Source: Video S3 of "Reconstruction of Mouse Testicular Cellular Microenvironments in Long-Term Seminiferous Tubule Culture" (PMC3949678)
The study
The authors cut mouse seminiferous tubules into pieces about 1 mm long, plate 50-100 of them per well in DMEM/F12 with 15% fetal calf serum at 37°C, without separating cell types, and follow the mixed culture of somatic and germ cells for up to eight weeks.

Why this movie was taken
It is part of the long-term description of how the culture changes, following one area around plated tubule material. It is unlabelled light microscopy (phase contrast is the method stated for monitoring cultures), a single panel with no fluorescent marker, so cell types cannot be told apart by colour. No drug or hormone treatment is mentioned for this movie. The day of culture is printed in the frames, from day 2 to day 56. The text says chosen areas were photographed every 1-3 days; the exact interval here is not given. The picture position within the black border and the lighting differ between time points. Mouse strain, age and scale are not stated for this movie.

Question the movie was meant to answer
What happens over weeks to the plated tubule material and to the cells around it?

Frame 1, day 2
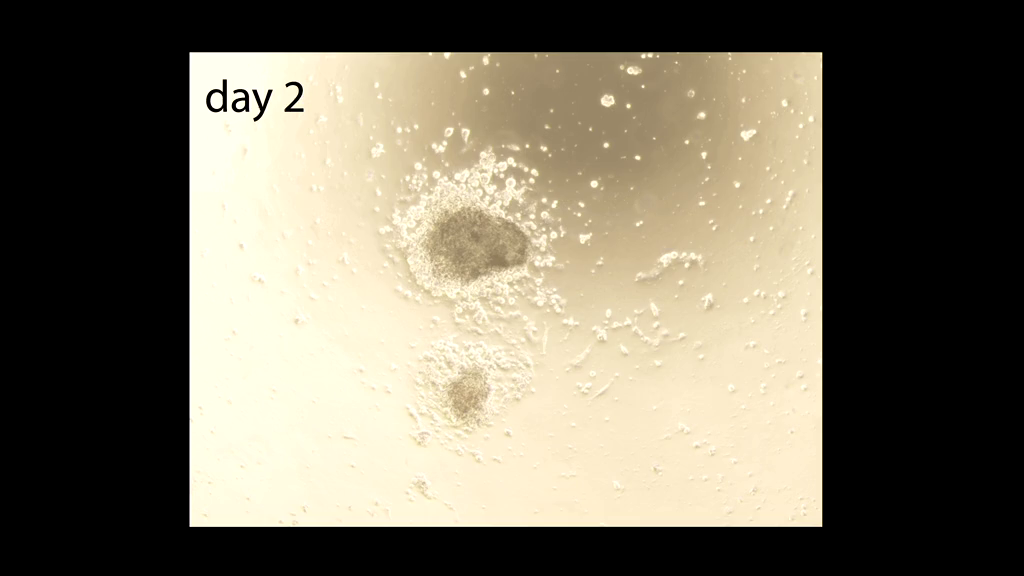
A seminiferous tubule is a sleeve of contractile peritubular myoid cells and basement membrane around Sertoli cells, which anchor and nourish germ cells as these move from spermatogonia at the base to sperm at the lumen. Cutting the tubule breaks that enclosure, and serum supplies attachment factors and mitogens that generally favour somatic cells over differentiating germ cells. With no cell type removed, the culture tests whether the fragments persist, disperse or reorganise, and which cells take over the dish.

At day 2 the tubule pieces have attached, or at least settled, and are losing their tubular form: two compact masses, one larger than the other, are too thick to pass much light and show no clear tube outline. Each is shedding or sending out cells, since a collar of rounded, refractile cells surrounds it and thins with distance. Many of these are probably germ cells released from the cut epithelium, which adhere poorly, though dying or not yet spread somatic cells would look the same. Somatic outgrowth has barely begun: a few elongated, flattened cells, probably peritubular or other fibroblast-like cells, lie beside and between the masses, while most of the surrounding dish holds only scattered round cells and remains open for colonisation.

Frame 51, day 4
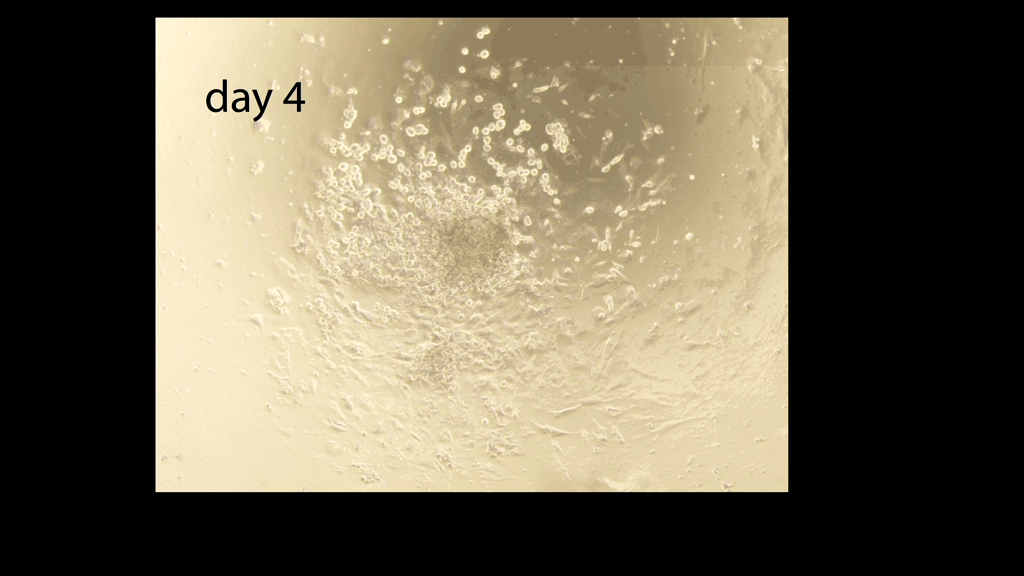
The tubule pieces are spreading into an adherent culture, first by loosening and then by somatic outgrowth. By day 3 both masses had thinned and lost their sharp edges, more than the changed lighting would explain, while the collar of round cells around the larger one widened. This suggests that cells inside are crawling out onto the dish and that the cut epithelium is losing its cohesion.

By day 4 elongated, flattened cells radiate from both masses, join them, and occupy dish that was nearly empty at day 2, confirming firm attachment. They are probably peritubular myoid or other fibroblast-like cells, perhaps with Sertoli cells, using serum-derived adhesion proteins. The masses are not the only likely source: similar cells lie among the scattered clumps of shed cells and along the edge of the field farthest from the masses, where none stood at day 3, so some have probably spread from those clumps or entered from other tubule pieces. Migration fits this speed, with division probably contributing.

Round, refractile cells persist, now more scattered on one side of the larger mass, some in pairs or short chains. These could be germ cells still linked by cytoplasmic bridges, dividing cells or simple contacts; shape cannot decide.

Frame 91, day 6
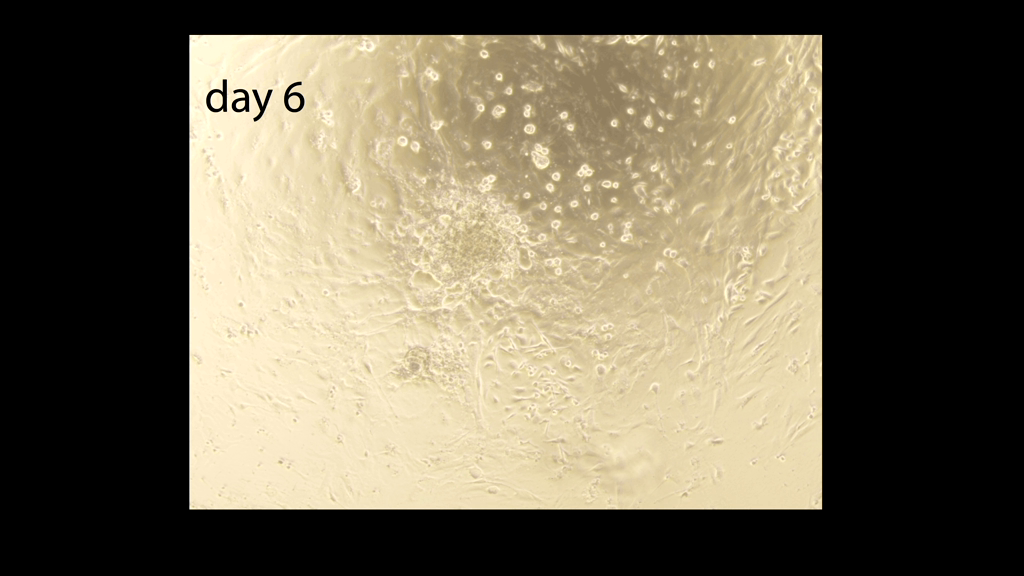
The somatic cells are now taking over the dish and closing into a near-continuous layer. Flattened, elongated cells fill the side of the masses that was almost bare at day 4 and reach most of the field's edges. The densest tract lies along an edge well away from the masses and runs past them rather than out of them, so cells have probably also arrived from neighbouring tubule pieces. So much new cover in two days probably needs serum-driven division as well as migration, though neither is visible directly. Neighbouring cells lie parallel in sweeping tracts, as crowded fibroblast-like or myoid cells generally do when contacts restrict their direction.

The tubule material keeps shrinking as this layer grows. The larger mass is thinner and lighter, and the smaller is reduced to a compact, rounded knot beside loose cells. Outward migration and cell loss would explain this; contractile cells may also be gathering what remains.

The dense collar of round cells has largely gone, leaving scattered ones, mostly on one side. Poorly attached germ cells probably died or washed away, but some round cells may simply have flattened into the layer.

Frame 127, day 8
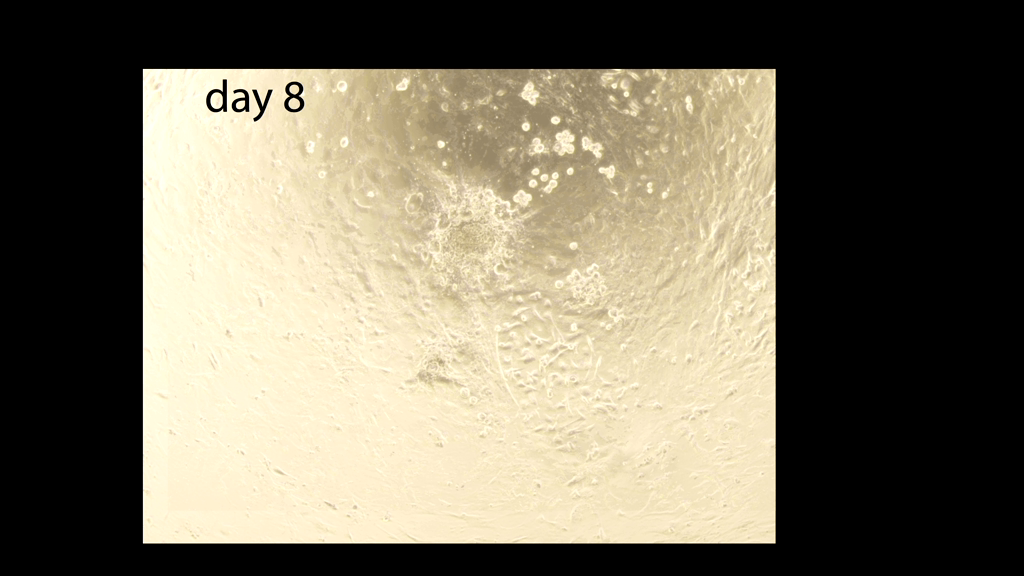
The surviving round cells are gathering into clusters while the somatic layer beneath them becomes denser. At day 6 most lay singly or in pairs; by day 7 many formed short chains and small groups, and by day 8 fewer are isolated, with tight rosettes above the larger mass and a new cluster beside it. Because single cells decline as groups appear, adhesion between neighbours probably contributes, perhaps helped by movement of the underlying cells or medium. Division could also enlarge groups. Spermatogonia can form clusters on somatic cells in other cultures, but shape alone cannot identify these as germ cells.

The somatic cells now look more closely packed, especially in the curved tracts flanking the larger mass, consistent with continued proliferation in serum; overexposure hides the layer on the other side. Both tubule remnants persist. The larger keeps a granular core with a fringe of round cells, so its rapid dispersal has slowed, and its remaining cells probably still hold together.

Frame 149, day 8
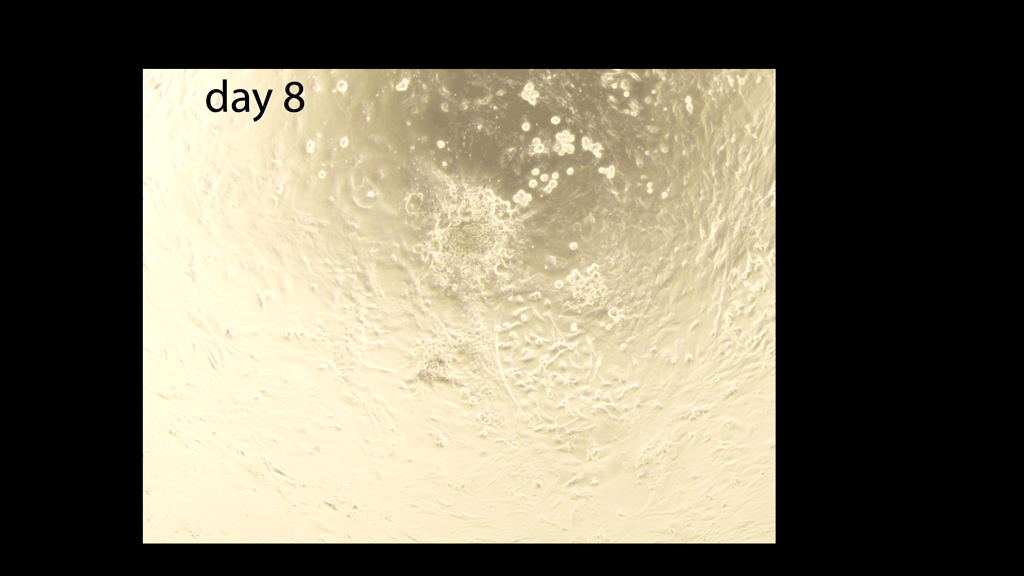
The culture shows no biological change here: every round cell, cluster and tubule remnant keeps its place and shape, as expected if the same day 8 photograph is still being shown. This stillness therefore says nothing about whether the cells have stopped migrating, dividing or clustering.

The picture does resolve faint detail better, which refines one earlier point. Elongated, flattened cells can now be made out on the overexposed side of the masses, so the somatic layer extends there too, although its density still cannot be compared with the tightly packed tracts opposite. Beside the larger remnant, a broad, thin, ring-like outline surrounds a small refractile body. It could be a very widely spread somatic cell, perhaps a Sertoli cell, or several flat cells around a rounded or dying one; without a marker its identity stays open.

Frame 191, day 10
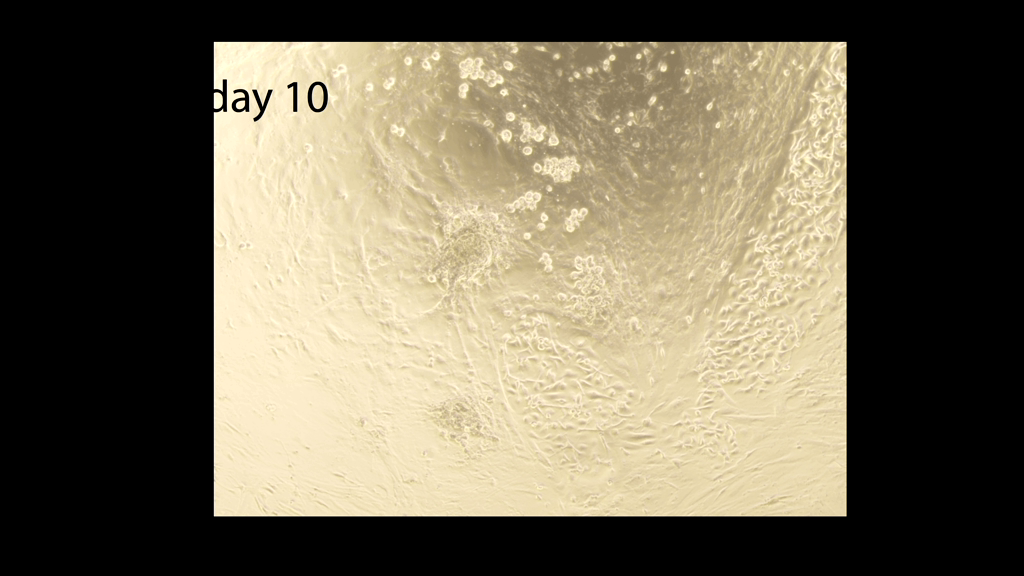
The somatic layer is sorting into distinct territories rather than just thickening. Short, thick, refractile cells now form a broad patch flanking the remnants, sharply bordered by a smooth tract of flat, parallel cells, and a second patch lies below the clustered cells. The second patch was already there, looser and edged by the same kind of fine parallel strand, at day 8, so it has filled in over two days. The first was a loose group at the edge of the field by day 9, and the shifted field now reveals more of it. Different adhesion between cell types could produce such borders; local crowding or retraction of one type is also possible. The thick cells might be Sertoli or epithelial-like and the tracts myoid or fibroblast-like, but this is a guess.

The larger remnant has lost much of its round-cell fringe, and taut-looking strands run from it toward the smaller one. That knot has loosened and lies about a fifth farther away than at day 9, so the layer is probably pulling or carrying it.

Round cells remain mostly clustered, some groups tightly packed, without clear overall expansion. The ring-like outline was gone by day 9, so it was transient.

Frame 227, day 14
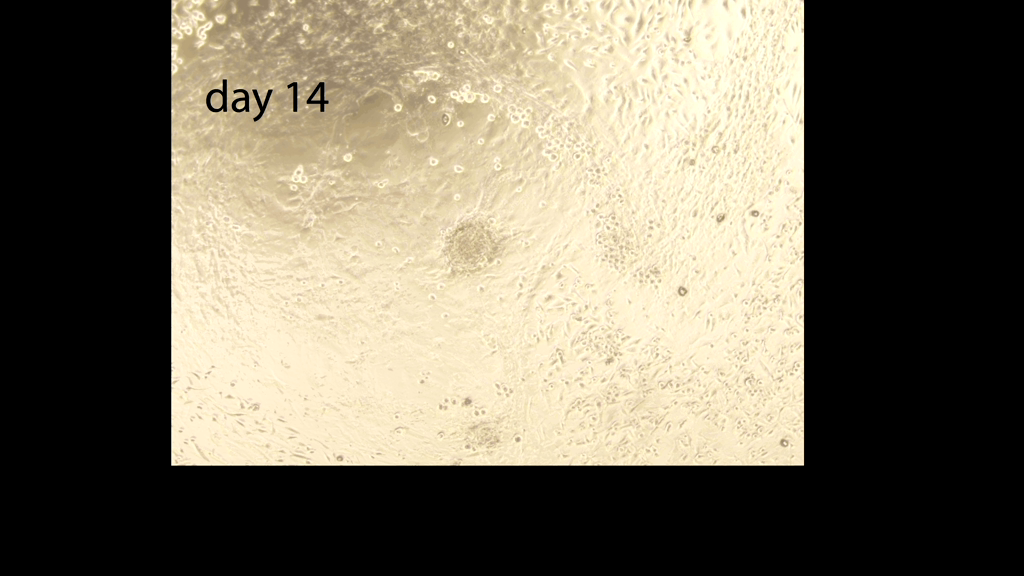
The larger tubule remnant is rounding up into a compact aggregate on a layer that keeps its territories. By day 14 it is a dense, nearly circular mound with short cells radiating from its rim, and the strands toward the smaller remnant are no longer evident. Myoid-like cells may be contracting around it, or cohesive cells may be minimising their exposed surface; a bubble-like ring hid its edge at day 11. The smaller remnant persists as a separate, granular mound and now lies farther from the larger one than at day 11, so the two are not being drawn together.

Round cells first gathered into larger chains curving toward the larger remnant by day 11, so grouping was still progressing. By day 14 few tight, refractile clusters remain; loose patches of flatter, duller cells lie along a similar curve instead. The chained cells have probably spread roughly where they were, while others detached or died, though brighter lighting limits any count.

The patch of short cells near the remnants still ends along a tract of elongated, parallel cells, much as at day 10, and a smooth tract still separates it from the cells farther out. The short cells are more widely spaced and many are dark and isolated, so the patch has loosened rather than mixed with its neighbours.

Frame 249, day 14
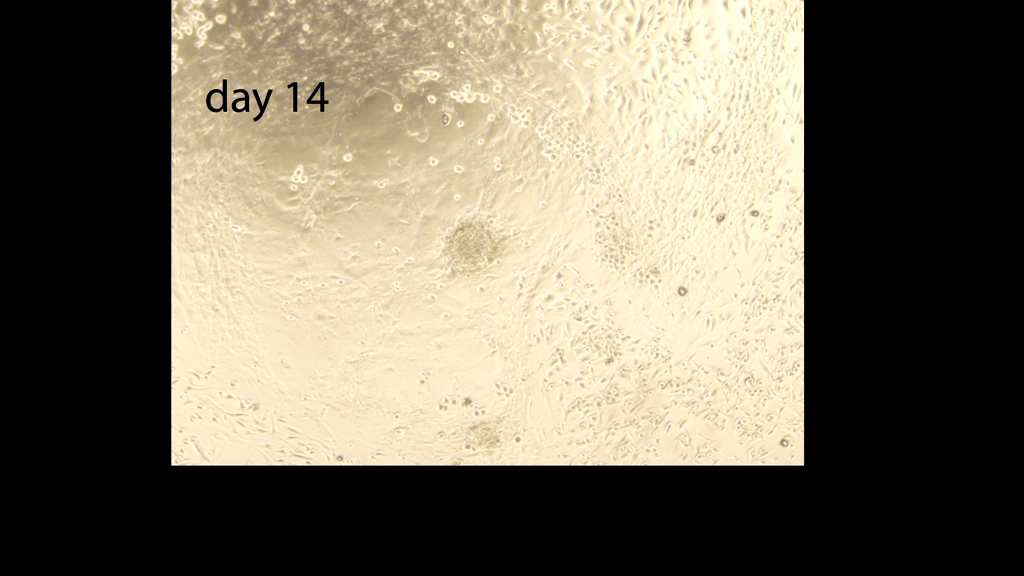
The culture shows no biological change here: the round aggregate, the loose patches beside it and the individual round cells all keep their shape and place, as expected if one day 14 photograph is still being shown. Nothing can be read from this about how fast the cells are moving or dividing.

Finer detail shows more of the layer. Thin, flat cells can be traced across much of the pale ground beside the aggregate, grading into a tract of elongated, parallel cells farther out, so the somatic layer seems largely continuous here but very flat, giving little phase contrast. Toward the edge of the field, slender cells with long processes stand out individually, probably fibroblast-like or myoid cells that are less spread or lie on top of others. The aggregate therefore probably sits on, or is anchored within, a somatic sheet, which could provide both adhesion and traction.

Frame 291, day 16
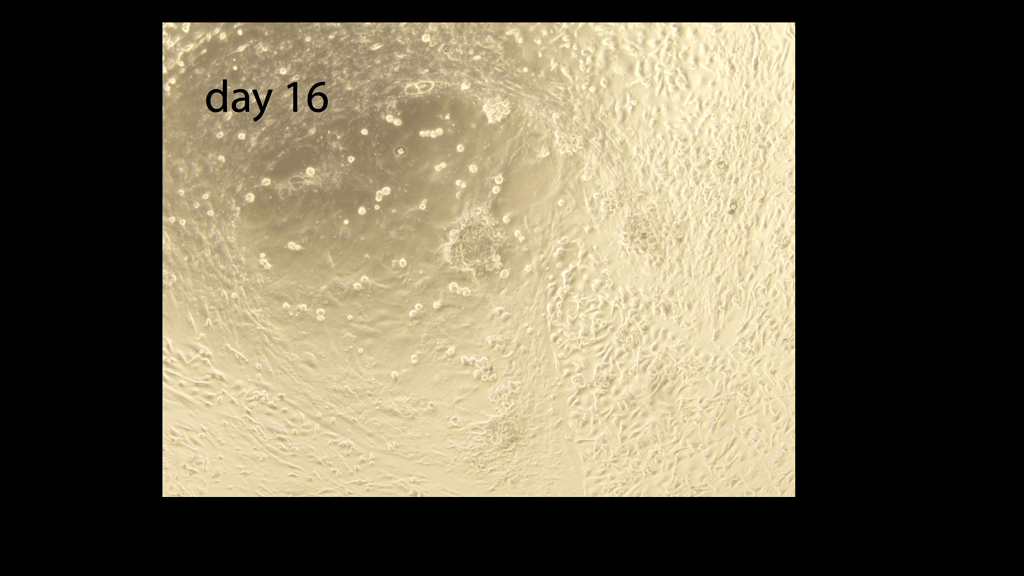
The somatic sheet keeps its distinct territories. By day 16 a smooth, very flat tract runs down from the round aggregate and meets densely packed, short, thick cells along a sharp edge, which a bundle of fine parallel strands also marked at day 15. Such a border, held while the cells on either side rearrange, fits different adhesion or alignment of two cell populations. Elongated cells, probably myoid or fibroblast-like, curve in parallel around the flat area below and beside the aggregate, as expected if crowding and tension align them.

The aggregate was still compact at day 15, but by day 16 its rim is looser and studded with round cells. The smaller tubule remnant survives as a granular mound on the same flat tract. A loose patch on the other side of the border has meanwhile drawn into a denser mound, probably through cohesion or traction from the sheet.

Many more refractile round cells, often in pairs or short chains, lie over the flat area than at day 15. The aggregate may be shedding them, or they may be dividing or detaching germ or somatic cells; altered focus and lighting could exaggerate the increase.

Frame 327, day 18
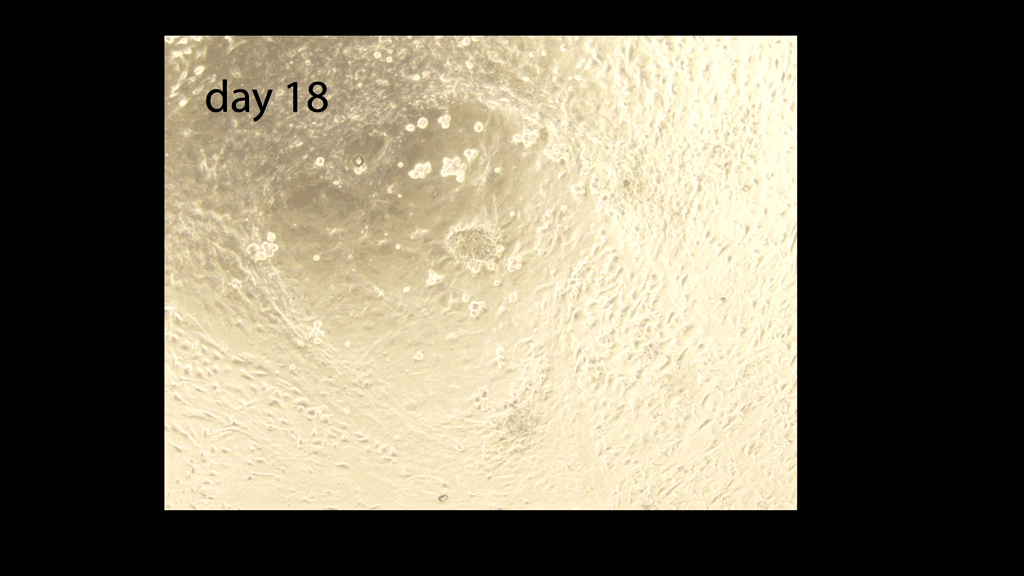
The surviving round cells are gathering again, much as at days 7-8, while the central aggregate tightens. The many single and paired cells of day 16 were already fewer by day 17, mostly in chains over the flat area and along its curved border. By day 18 they form tight, bright clusters. Adhesion between neighbours, perhaps aided by movement of the sheet below, probably explains this better than division alone, since isolated cells decline. Others may have died, spread or been lost in a medium change, so the day 16 rise was short-lived.

The aggregate has pulled in its loose rim and become a smooth-edged oval with round cells along one side, consistent with cohesion or contraction around it. The neighbouring mound has instead loosened, so its condensation did not last.

Elongated cells beside the flat area now form a more distinct, taut-looking bundle with clusters resting on it, suggesting tension in the sheet. Brighter lighting prevents judging whether the sharp border by the short, thick cells has truly blurred.

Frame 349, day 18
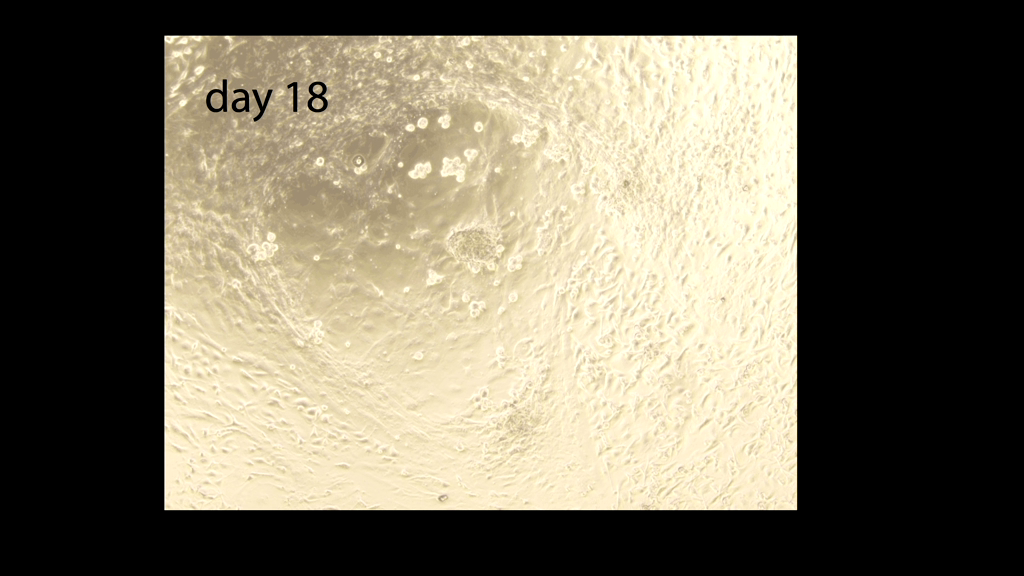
The culture shows no biological change here: the oval aggregate, the looser mound and every cluster of round cells keep their place and shape, as expected if one day 18 photograph is still being shown. This stillness says nothing about whether clustering or contraction has stopped.

The somatic layer resolves slightly better. Low ridges and fine processes cross much of the flat area around the aggregate, so very thin, spread cells probably line it rather than leaving bare dish. The taut-looking bundle continues past its resting clusters into the parallel cells curving below the flat area, which suggests one aligned tract that could carry tension around this region, although alignment alone does not prove force. On the opposite side, narrow parallel strands still lie between the flat area and the short, thick cells, so that boundary appears to persist at least in part, despite the bright lighting.

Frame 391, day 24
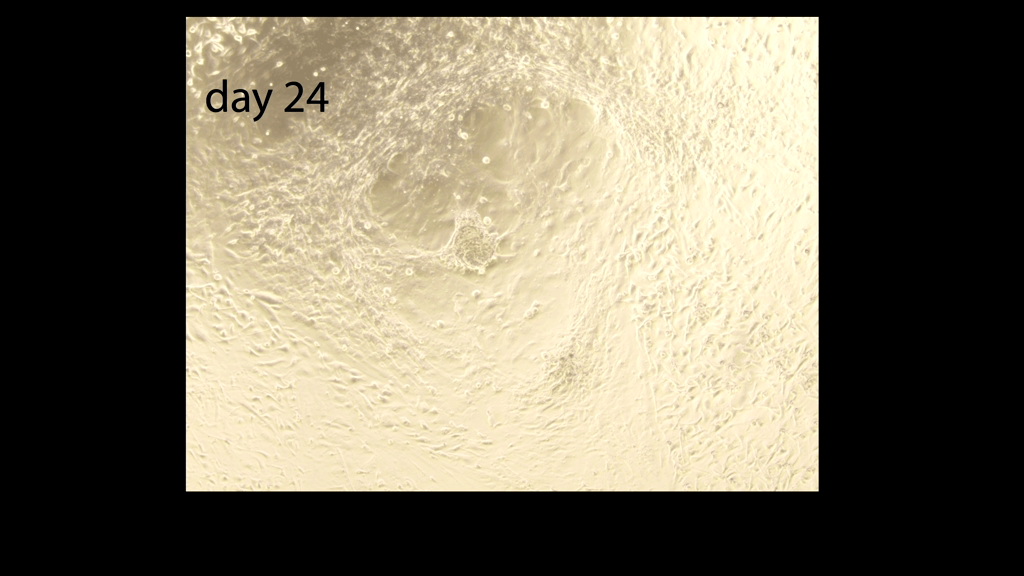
The somatic sheet is thickening around the flat area, closing in on it and tethering the central aggregate, while the round-cell population collapses. By day 21 the tight clusters of day 18 had given way mostly to single cells over the flat area, and by day 24 few of these remain. Their grouping was therefore not stable; the cells probably died, detached or were lost in medium changes, though some may have spread into the sheet.

Densely packed, elongated cells now form a raised, curved rim around much of the flat area. Between days 21 and 24 one side of this rim advanced to within about two aggregate diameters of the aggregate, narrowing the flat area. The taut bundle, still distinct at day 21, has merged into a broader, layered-looking band, consistent with continued proliferation, cells piling over one another and an inward pull.

The aggregate has rounded up again and sends strands to this rim, while low ridges cross the flat area, so contractile, perhaps myoid-like, cells may be pulling between them. The smaller tubule remnant, a compact mound at day 21, now continues into aligned cells, suggesting that the sheet is incorporating it.

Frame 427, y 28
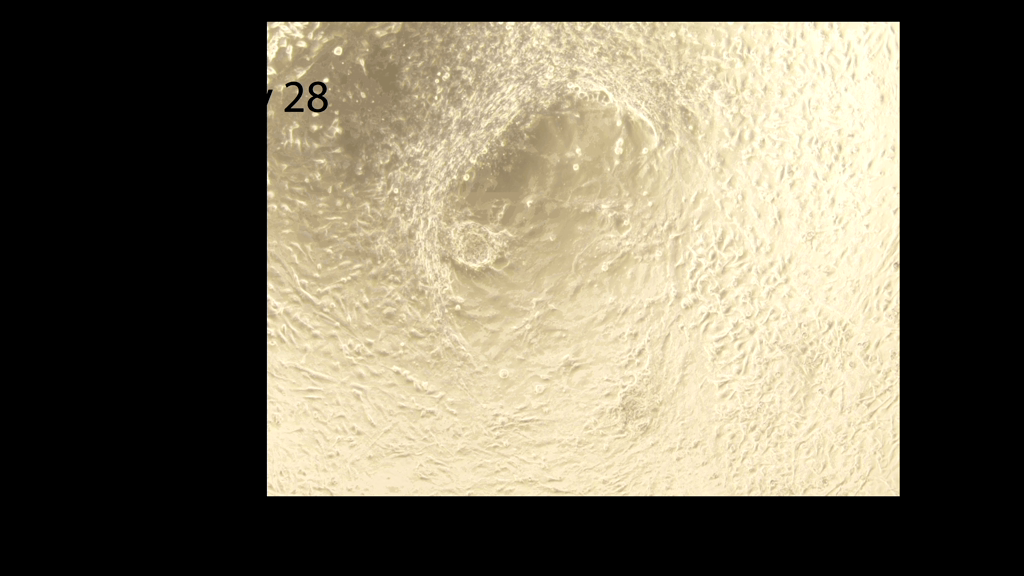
The somatic sheet has apparently pulled the central aggregate up against its thick rim. Strands spanned the gap at day 24, but by day 26 the aggregate lay almost at the rim and had moved about one of its own diameters farther from the smaller tubule remnant. Its position changed little more by day 28. The smaller remnant and the border with the short, thick cells kept roughly their distance from each other, so the aggregate itself moved, supporting the earlier idea of traction. Contractile, perhaps myoid-like, cells shortening these strands could do this, although active migration of the aggregate is also possible.

The rim sharpened by day 26 and continued as a taut-looking band along the border with the short, thick cells. That band was less distinct by day 28, perhaps because cells rearranged or tension fell, though focus may contribute. Ridges now cross the flat area, consistent with elongated cells or folds in a strained sheet.

The aggregate now has a refractile shell around a paler core, suggesting that its centre has thinned or lost cells. The smaller remnant is merging into the surrounding layer, as day 24 suggested. Round cells remain sparse.

